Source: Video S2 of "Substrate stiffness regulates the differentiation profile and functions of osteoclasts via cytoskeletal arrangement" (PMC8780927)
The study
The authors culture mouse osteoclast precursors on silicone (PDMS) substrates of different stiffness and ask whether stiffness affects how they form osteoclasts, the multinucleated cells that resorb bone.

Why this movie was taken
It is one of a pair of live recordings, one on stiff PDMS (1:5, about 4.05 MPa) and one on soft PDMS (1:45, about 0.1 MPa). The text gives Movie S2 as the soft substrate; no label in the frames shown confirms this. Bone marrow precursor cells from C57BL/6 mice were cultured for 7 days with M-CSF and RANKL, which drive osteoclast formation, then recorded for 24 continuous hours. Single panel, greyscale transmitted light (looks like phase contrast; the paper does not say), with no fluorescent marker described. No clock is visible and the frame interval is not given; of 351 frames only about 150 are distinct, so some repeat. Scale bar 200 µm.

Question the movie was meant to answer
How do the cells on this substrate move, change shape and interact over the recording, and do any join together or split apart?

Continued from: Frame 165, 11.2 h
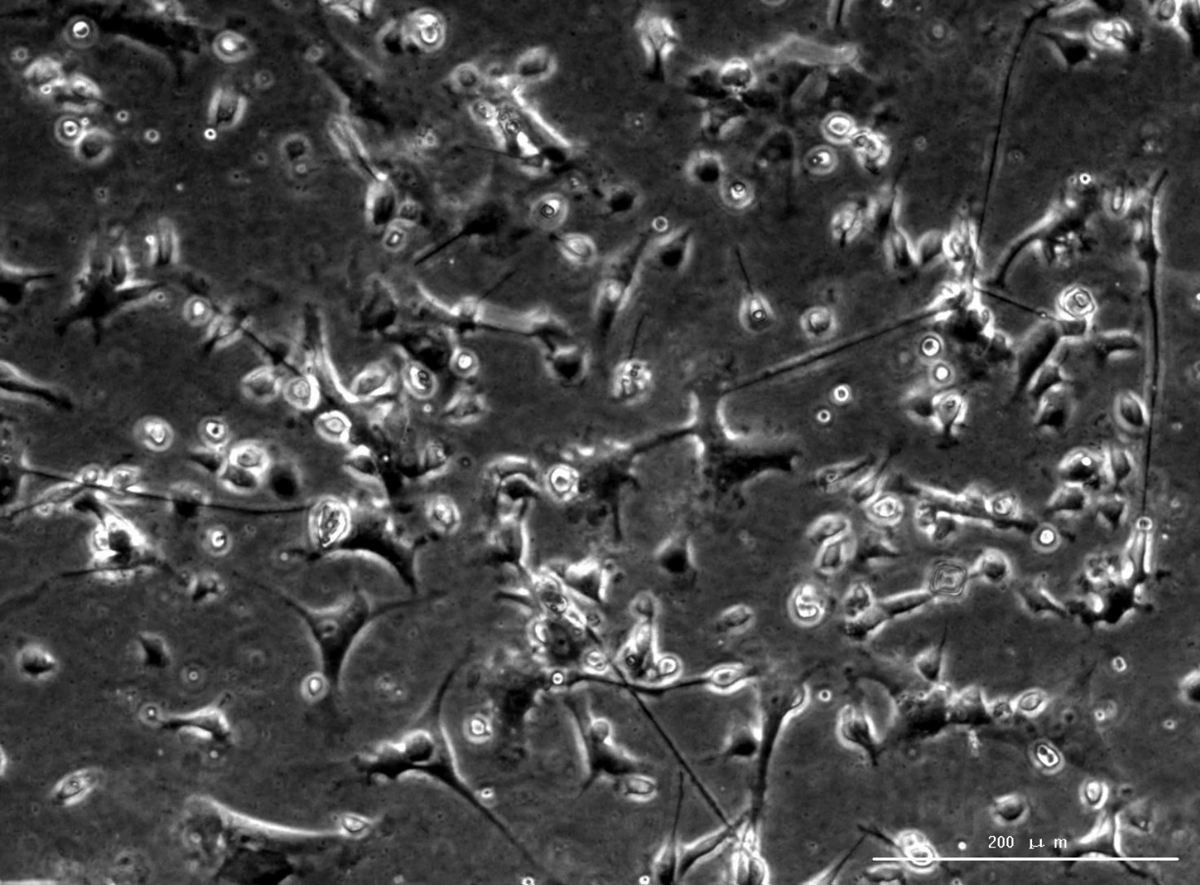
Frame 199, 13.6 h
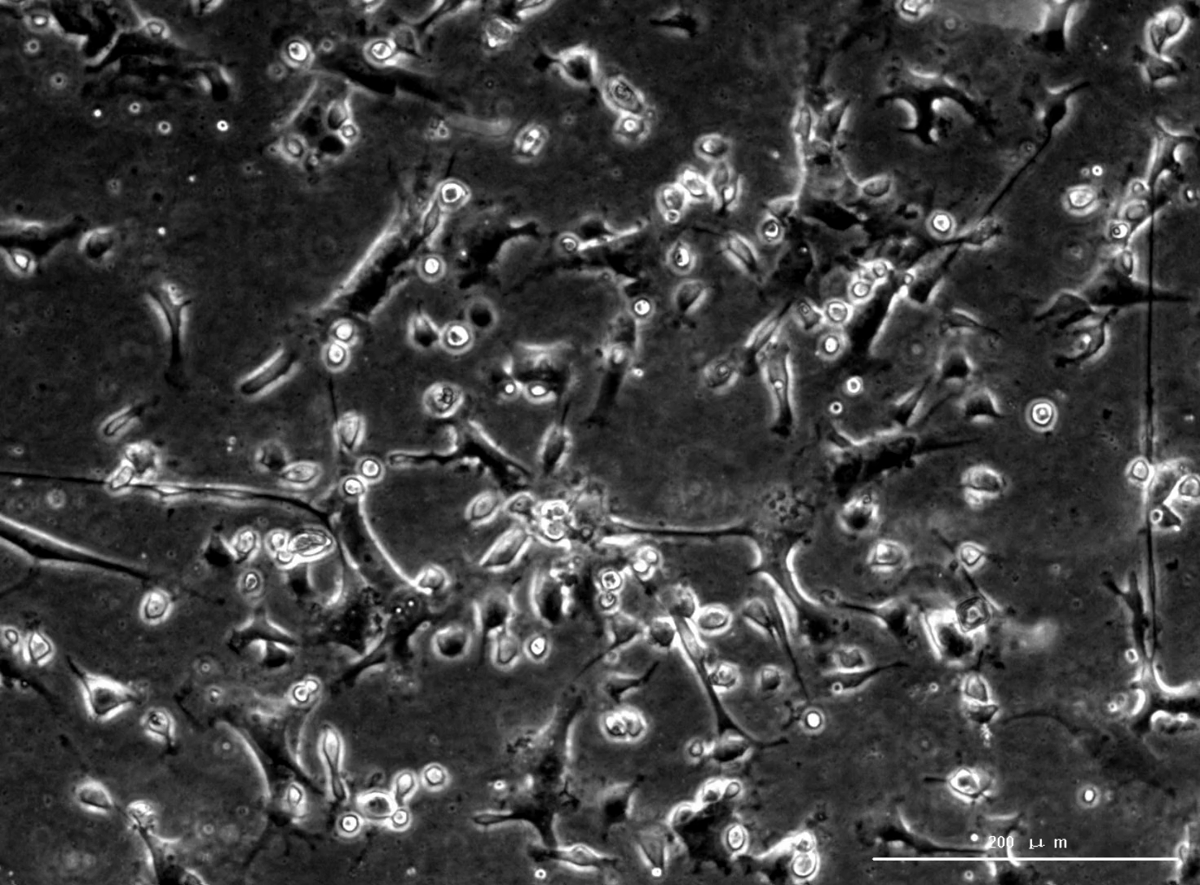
The cells are now making and parting broad links, while a thinner one lasts. Left of centre, a granular body that had drawn in among rounded cells at 12.4 h becomes a concave sheet by 12.8 h, with a thick arm running about 125 µm down to another spread body. By 13.2 h the arm's upper end is a small foot standing clear of the sheet, and by 13.6 h the column is gone. The lower body was already separate near 12.2 h, with a long process reaching up toward the sheet, and the join is seen in only one of the images, which come about 20 minutes apart. Reaching, touching and retracting therefore fits better than fission of one osteoclast.

The two granular bodies below the right-hand network, joined by a narrow process at 12.2 h, lie nearly side by side at 12.8 h. They then move apart, still joined by two strands at 13.2 h and one thread of about 100 µm by 13.6 h. The network's long strand toward them disappears after 13.2 h, so that pulling line was temporary. Tube-linked bodies that approach and withdraw are how dividing osteoclasts look in other cultures (PMC3349023), but two attached cells would look alike. Rounded cells crowd the left one but keep their outlines, so I still see no convincing fusion.

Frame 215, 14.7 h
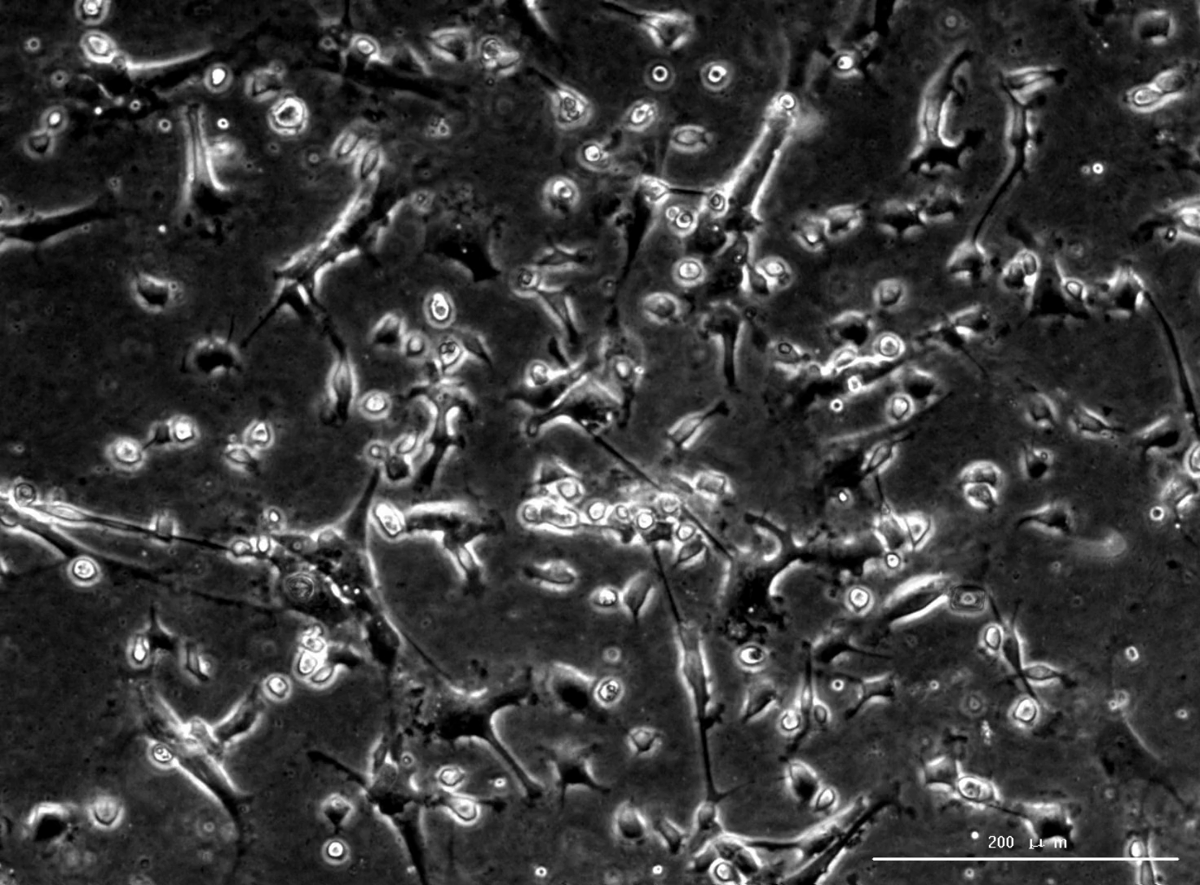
The cells are crawling apart while staying tethered, and one rounded cell becomes the main fusion candidate of this interval. In the centre, a cell leaves its crowd of rounded neighbours and climbs about 90 µm. Its thread to the granular body on the right swings from level to diagonal and lengthens from about 95 to 125 µm without breaking. The granular body draws into a bar by 14.3 h, then sends out arms again, so the link probably survives because both ends stay attached while pulling.

At lower left, the spread body keeps its long strands to the left and extends its concave margin. The large rounded cell that had kept its outline beside it now appears over it, losing its bright halo to leave a faint ring by 14.7 h. Fusion or engulfment could begin this way, but flattening on top is equally possible. The right-edge strand, taut through 14.3 h, is shorter and bowed by 14.7 h, suggesting lost tension or a shifted anchor.

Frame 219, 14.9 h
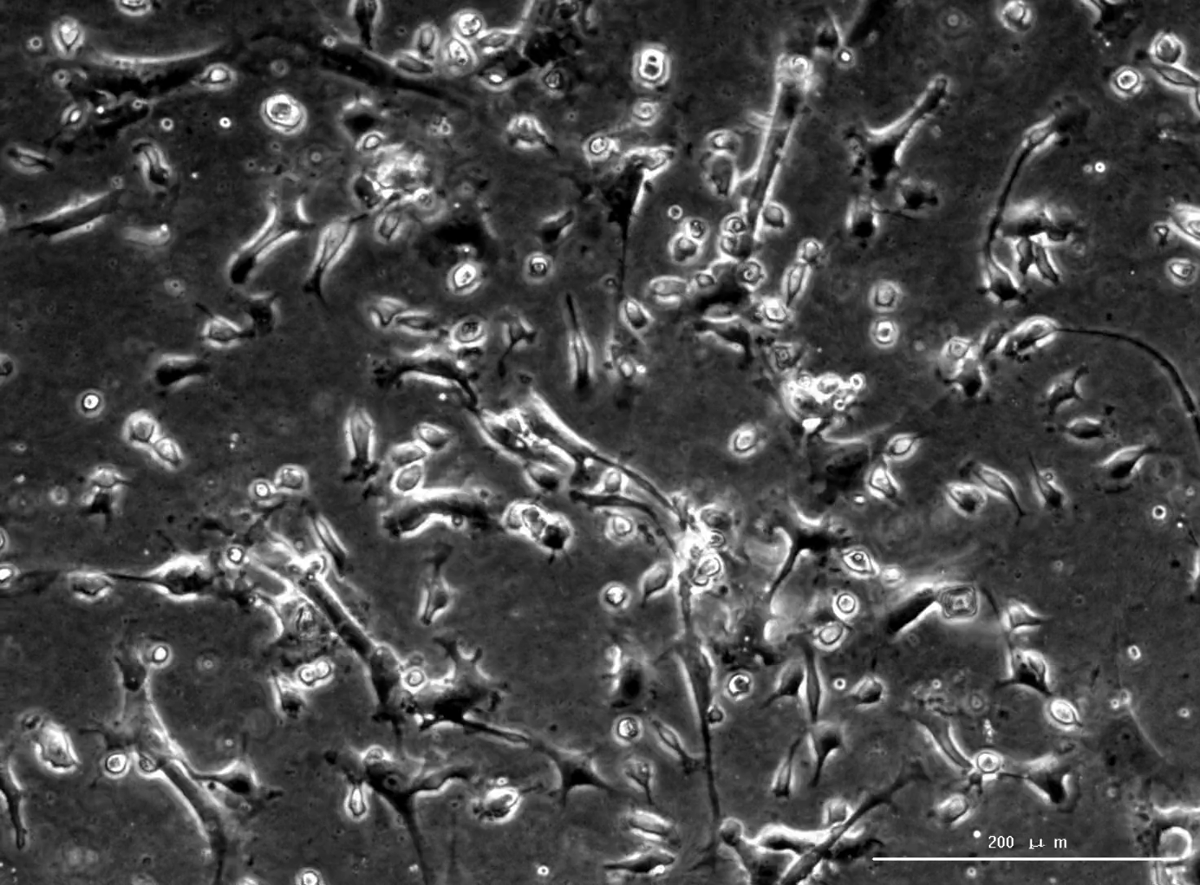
The cells rearrange widely across the field, but about as much as they do in any step here: successive images come roughly 20 minutes apart throughout, and few cells can be matched by shape from one to the next.

In the centre, long bodies now lie in parallel and converge on a tight knot of rounded cells, where a looser row of cells lay before. The strand running down from that row persists, so the knot is probably a shared anchor where contractile cells pull together. The granular body can be followed by a bright speck it carries; it now lies faint and flat below the knot, so its link to the climbing cell may run through the knot rather than be lost. The forked arm it bore at 14.7 h has left it, and a star-shaped cell stands free on that side. Fission would look like this, but so would a neighbour letting go.

At lower left, the spread body draws in its concave margin to a thick, straight band, while the ringed cell keeps an outline, which weakens the fusion reading. The right-edge strand is longer again but curved, so a shifting anchor explains it better than simple recoil.

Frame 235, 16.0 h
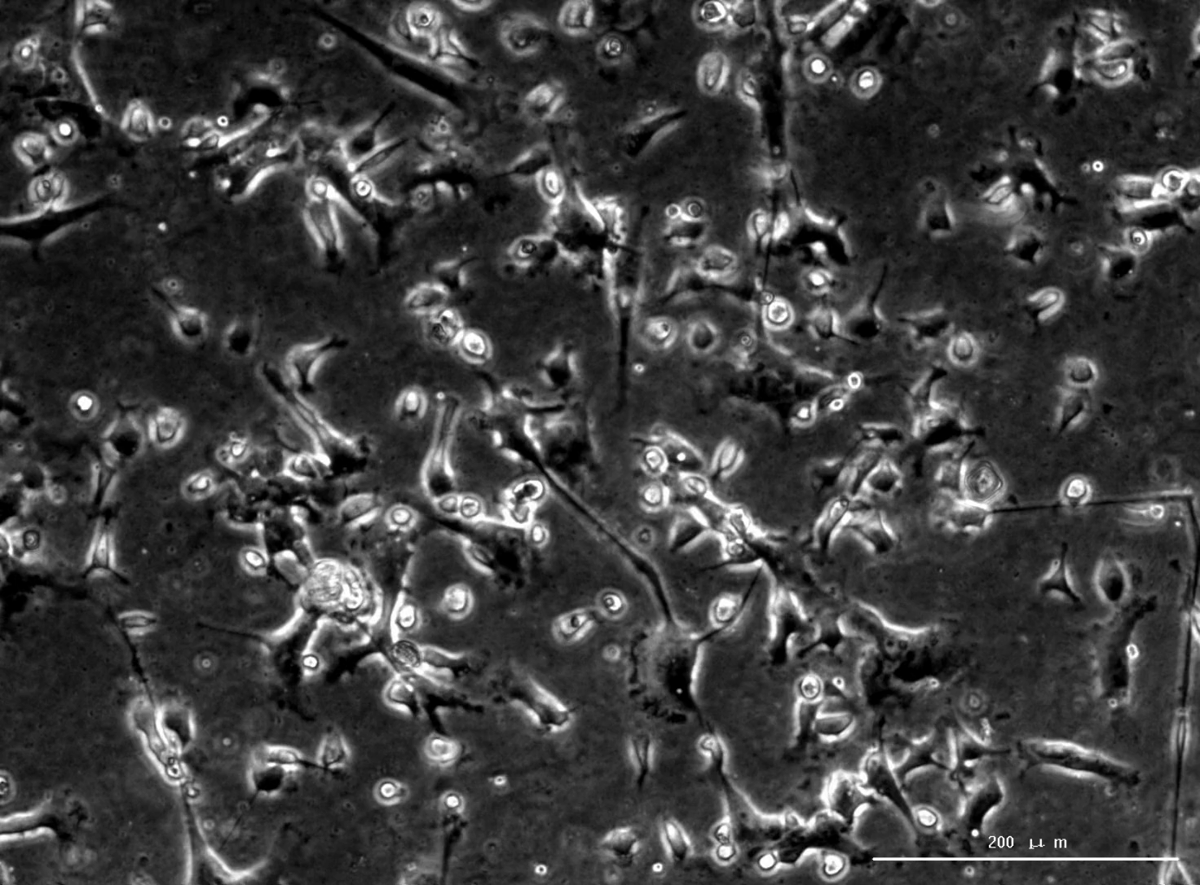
Tension is redrawing the network, and the strands are outlasting the cell groups around them. In the centre, the long bodies that lay in parallel become one branched cell with a single taut shaft by 15.3 h. Fusion is possible, but one cell could simply have withdrawn in the roughly 20 minutes between images. By 16.0 h the shaft still spans about 160 µm and ends on the broad, granular spread cell, still marked by its bright speck, while the nearby rounded cells lie in a looser row. I called the knot of rounded cells the anchor; the granular cell, faint beneath it earlier, is the better candidate.

The curved right-edge strand becomes two straight segments meeting at a right angle, which suggests tension on both sides of one fixed adhesion.

At lower left, the ringed cell is sharply outlined again by 15.3 h, so it had lain over the spread body rather than merged with it. The thick band gives way to shorter arms around a rounded, textured body roughly 50 µm across. An osteoclast retracting, cells merging or a tight cluster could all look like this; without visible nuclei, fusion remains unproven.

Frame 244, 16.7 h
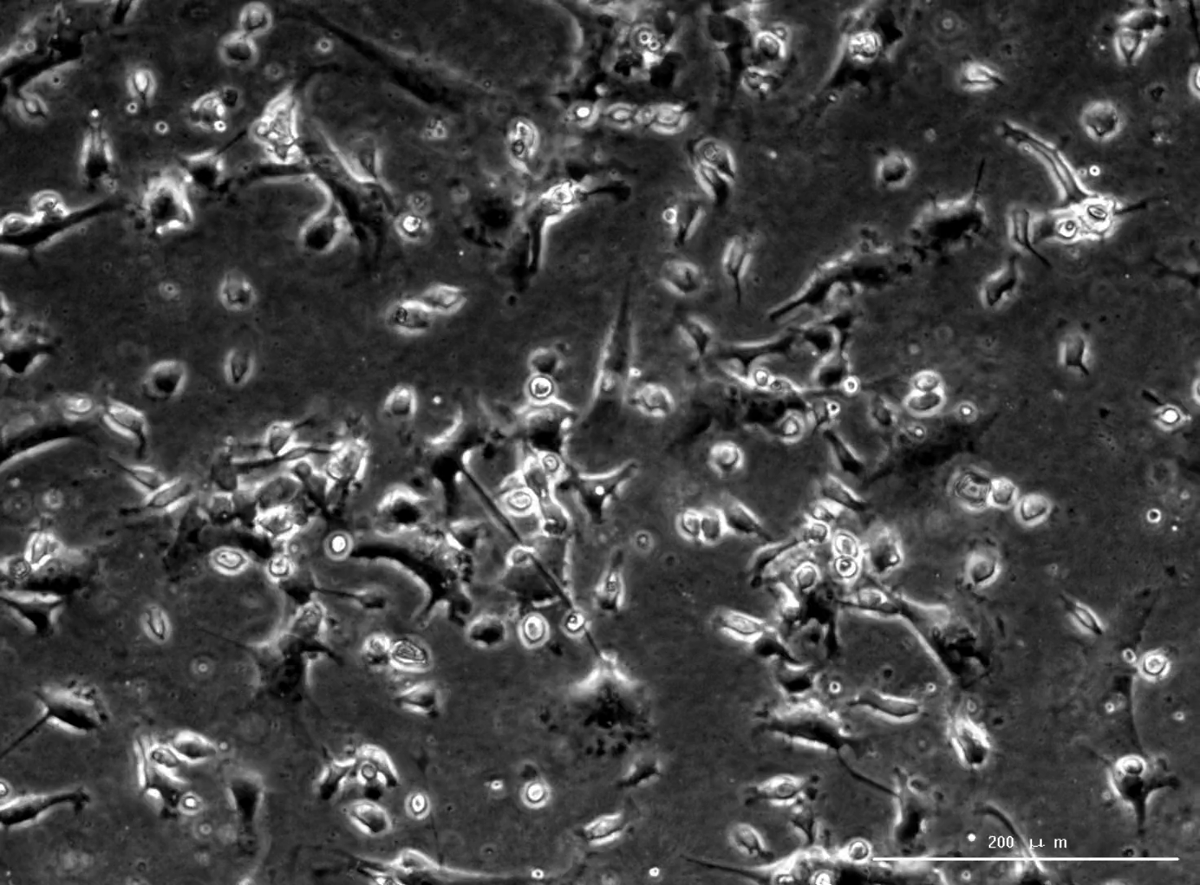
The network is giving up its long pulling lines while one central link survives, and the best cluster candidate for fusion is coming apart. At lower left, the textured body resolves by 16.5 h into a tight bunch of small, separately outlined cells about 55 µm higher, then into a loose group by 16.7 h. If these are the same cells, they were aggregated, so the merging or retracting osteoclast I allowed for is now less likely.

In the centre, the link is a short thread running past two rounded cells at 16.5 h and a straight, taut shaft of about 150 µm by 16.7 h, with rounded cells still lying along it. Its granular end cell has lost its lower process and sits about 45 µm away, so that anchor is itself mobile, and contractile pull probably keeps the link straight.

The right-angled strand at the right edge is gone by 16.5 h, so its corner adhesion was temporary. I see no convincing fusion or fission, though the distance cells move between images limits tracking.

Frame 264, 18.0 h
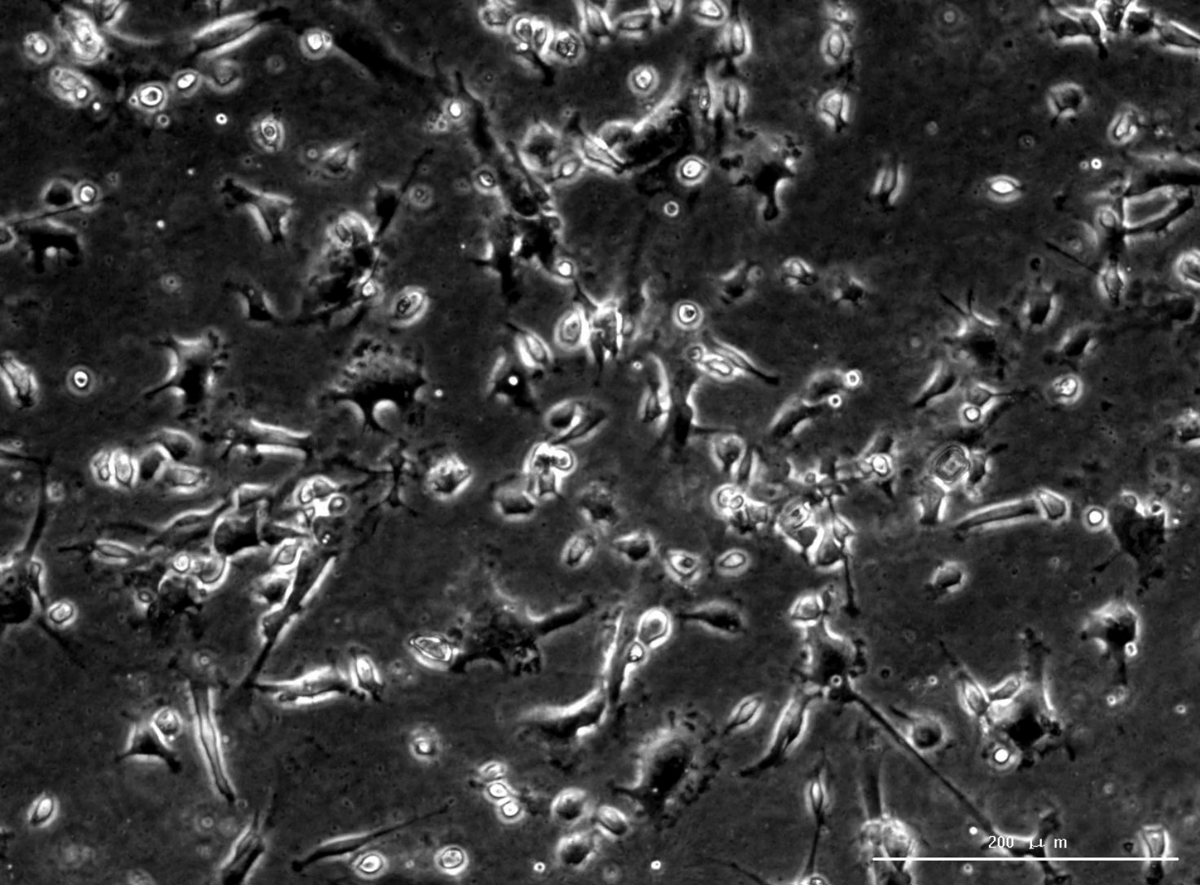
The last long central link now lets go, while its end cells survive separately; this is the closest match to osteoclast fission so far. The shaft lengthens from about 160 to 200 µm by 17.3 h, its lower end widening into the flattened granular cell. By 17.8 h it is gone, and by 18.0 h the upper cell is a compact granular body with a concave margin. Small rounded cells lie along the shaft in the last images that show it. In other cultures, osteoclast compartments pull apart on thin tubes that break, usually where a small mononuclear cell crosses (PMC3349023). Loss of one adhesion between two separate cells could look the same; release itself is not visible.

To its left, the arched granular cell at 17.1 h is joined by a fine bridge to a smaller lobed body, and by 17.3 h stands apart. This could be fission, but a neighbour letting go fits too. The granular cell then re-spreads as a crescent and later a star with one thick arm, probably through adhesion turnover and actomyosin pull.

At lower right, another thread, slack at 17.3 h, draws straight by 18.0 h, so cells keep making new tethers. The left-hand cluster still shows separate outlines and no convincing fusion.

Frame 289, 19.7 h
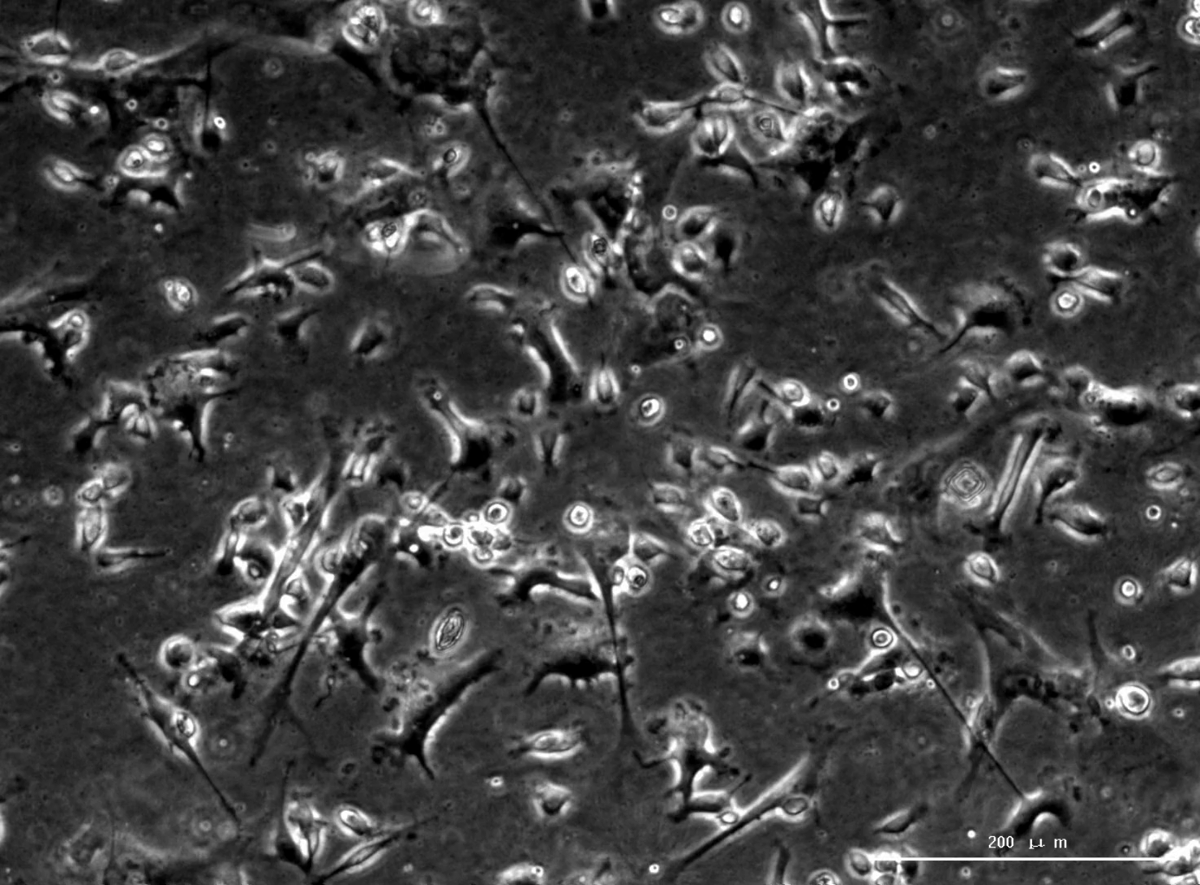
Pulling lines are being both maintained and newly drawn out, while rounded cells gather and partly disperse without fusing. The lower-right tether stays straight throughout, lengthening modestly from about 130 to 150 µm as both ends shift, so contractile bodies probably hold it tense while crawling. This makes it more durable than most recent links.

In the upper centre, a broad dark band reaches a rounded cell by 18.9 h, narrows by 19.2 h and is a thread of about 120 µm by 19.7 h, still attached to a large granular body above. That cell probably withdrew its cytoplasm, leaving a retraction fibre; this could precede fission, but nothing has parted and nuclei are unresolved.

Below, rounded cells form two tight clusters by 18.9 h. By 19.7 h the right-hand one has opened into separately outlined cells, while the left keeps a small bunch packed together. Close packing is again at least partly reversible, probably reflecting adhesion or pulling by neighbours rather than commitment to fuse. I see no convincing fusion.

